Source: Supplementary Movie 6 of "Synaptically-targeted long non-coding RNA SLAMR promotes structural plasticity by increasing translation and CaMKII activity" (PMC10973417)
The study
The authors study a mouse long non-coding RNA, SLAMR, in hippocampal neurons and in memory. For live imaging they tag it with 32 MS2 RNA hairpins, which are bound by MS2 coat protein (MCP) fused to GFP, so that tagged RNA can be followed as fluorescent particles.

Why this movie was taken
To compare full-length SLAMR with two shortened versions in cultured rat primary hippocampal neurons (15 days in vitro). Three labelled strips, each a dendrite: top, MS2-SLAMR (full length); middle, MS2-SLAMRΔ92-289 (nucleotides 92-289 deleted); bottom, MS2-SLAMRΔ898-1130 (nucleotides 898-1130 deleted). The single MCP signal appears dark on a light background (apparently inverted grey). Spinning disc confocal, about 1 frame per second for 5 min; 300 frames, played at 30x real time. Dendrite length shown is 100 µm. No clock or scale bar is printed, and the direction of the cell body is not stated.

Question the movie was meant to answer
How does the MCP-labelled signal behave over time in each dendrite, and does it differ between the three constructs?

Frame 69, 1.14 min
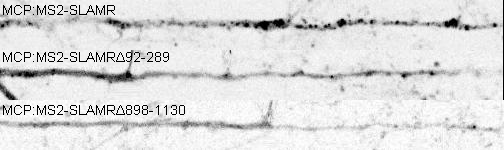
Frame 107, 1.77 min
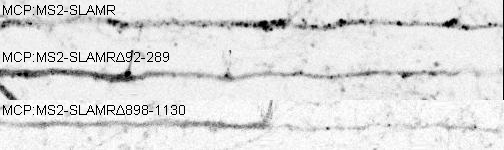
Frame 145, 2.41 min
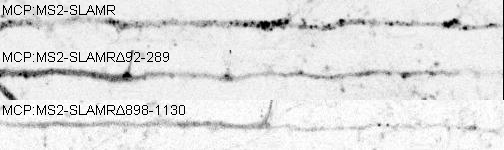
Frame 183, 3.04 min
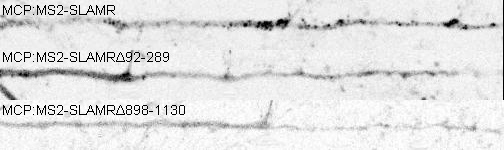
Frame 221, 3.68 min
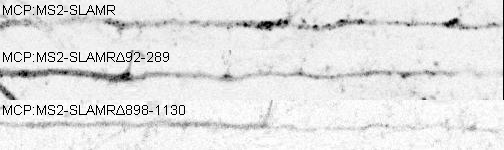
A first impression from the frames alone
Two granules arriving from opposite ends stop at almost the same place and stay about 1.5 µm apart. Seen: one granule runs about 19 µm toward the branch at 0.9 µm/s and halts abruptly near 1.07 min. A second leaves the branch at 1.51 min, runs about 23 µm outward at about 0.75 µm/s and halts near 2.03 min just short of the first. They neither pass nor merge for about a minute, and from 3.71 min the far-end granule creeps back outward. Established: organelles and microtubule ends can stop cargo in dendrites. Inference: a fixed local feature, such as an anchor, a spine-base organelle or a microtubule discontinuity, stops granules coming from either side. The parked granule may itself block the newcomer. One case could be coincidence.

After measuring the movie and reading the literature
Two converging RNA granules park near each other
In 1 of 4 dendrites carrying a shortened RNA, two RNA particles travelling toward each other both stopped within the same few micrometres and sat about 1.5 µm apart, but one pair cannot show a shared stopping place, and particles elsewhere pass parked ones, so simple blocking is unlikely.

Said first: the decisive tests could not be run. There is no actin, microtubule, synapse or organelle marker in this strip, and there are too few runs for a proper shuffle of successive stops. A small substitute test came out negative outside this dendrite.

What is seen is one pair in one of four Δ898-1130 dendrites. Granule A comes from the thin distal end at 0.94 µm/s and its fast run ends near frame 65. Granule B leaves the branch near frame 92, moves outward at 0.73 µm/s and stops sharply at frame 122. They rest 1.6 µm apart, narrowing to 1.3 µm, without merging or passing. From about frame 223 A creeps outward at 0.055 µm/s and fades. Drift is small and no frames repeat.

One correction is needed. A first stopped at x≈396, crept to 393, paused, and crept to 388 before B arrived. The two fast runs end 3.4 µm apart; the 1.5 µm spacing partly reflects A's creep.

Whether one fixed feature stops both is undecided. Random stops would fall within 1.6 µm in 7% and within 3.6 µm in 15% of cases, and the event was chosen by eye. Three rest points match faint shaft spots present beforehand (P=0.03), beside a side process, but other rest points of the same granules miss them. Over eleven hand-picked stops in five dendrites P=0.13, and 0.49 without this one.

Blocking by the parked granule is disfavoured, not excluded. By eye, granules cross parked spots at least five times in four strips, including A itself and, after a brief slowing, a Movie 7 granule that then settles beside a faint one. Against this reading, one Movie 9 run ends at a bright parked granule, and a Δ92-289 granule pauses at two faint ones.

None of the three other Δ898-1130 dendrites repeats the arrangement; Movie 7 is loosely similar.

Supplementary Fig. S6E plots this dendrite, with both tracks and the parked lines visible. The passages read do not discuss the pair, but report docking and turning at occupied spines. The nearest published result opened is docking of MS2 granules near PSD-95 in dendrites; stalling at actin patches is also known. What is left as new is a single example of two opposed arrivals.

The most economical reading, about 75%, is ordinary run-and-rest transport with docking in one neighbourhood, partly or wholly by chance. Its molecular cause is untested.

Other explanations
1. One fixed feature stops cargo from both sides (about 15%). For: run ends within 3.4 µm; P=0.03 peak match in this dendrite. Against: A crept through 1.7 µm of the zone in and partly back; 1 pair; P=0.49 in the other dendrites. Cause untested.
2. The parked granule blocks the newcomer (about 5%). For: B stops 1.6 µm short of A; in Movie 9 one run ends at the bright parked granule x=98; the Δ92-289 granule pauses at faint parked spots 174 and 143. Against: at least 5 kymograph crossings of parked spots in 4 strips, counted by eye: x=474 and 448 here, 79 in Movie 7 (brief slowing before it), 438 in Movie 8, 226 in Δ92-289. Here A went 481.7→467.4 over frames 47-50 and 456.7→437.7 over frames 52-56, about 4.8 px/frame, its run average; fits on the parked spot itself, frames 48-49, cannot separate the two. Nor is 1.6 µm contact: spot full width is about 0.5 µm. A crossing does not exclude blocking on a shared track.
3. Microtubule discontinuity (about 5%). For: known for axonal vesicles (abstract only). Against: nothing measured; untestable here.
4. Artefact (under 1% for arrivals and stops): drift and repeats excluded; late fading may be bleaching or focus.

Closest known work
Nearest, opened: PMC6639396 (passages): MS2 Rgs4 granules in rat hippocampal dendrites dock and undock near PSD-95. Same: system, preparation, docking. Left as new: only one example of two opposed arrivals parking side by side.
PMC6669925 (passages): dendritic lysosomes and KIF17-driven peroxisomes stall at F-actin patches, with shifted-mask control. Differs: organelles, actin imaged.
PMC9804286 (passages): β-actin mRNA docks at axonal actin patches while others pass. Differs: axon.
PMC5783941 (passages): dendritic β-actin mRNP alternating run and rest.
PMC10973417 (source, opened): docking and turning at occupied spines.
PMC3956895 and PMC7873188: abstracts only.

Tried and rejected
- Simple blocking: at least 5 crossings in 4 strips by eye against 1 run ending at a bright parked granule (Movie 9).
- Both granules riding one structure: steps uncorrelated; weak, since both are nearly still.
- Stops at earlier bright spots as a rule: P=0.13 for 11 hand-picked stops, P=0.49 for the 8 outside this dendrite; mean brightness P=0.27 and 0.32; Movie 7 and 8 stops miss by 16, 8, 6 and 4 px. The measure does recover a visible case (Movie 9 x=98, z 4.4), but power is low.
- Drift and repeated frames.
- A sixth other movie could not be opened.

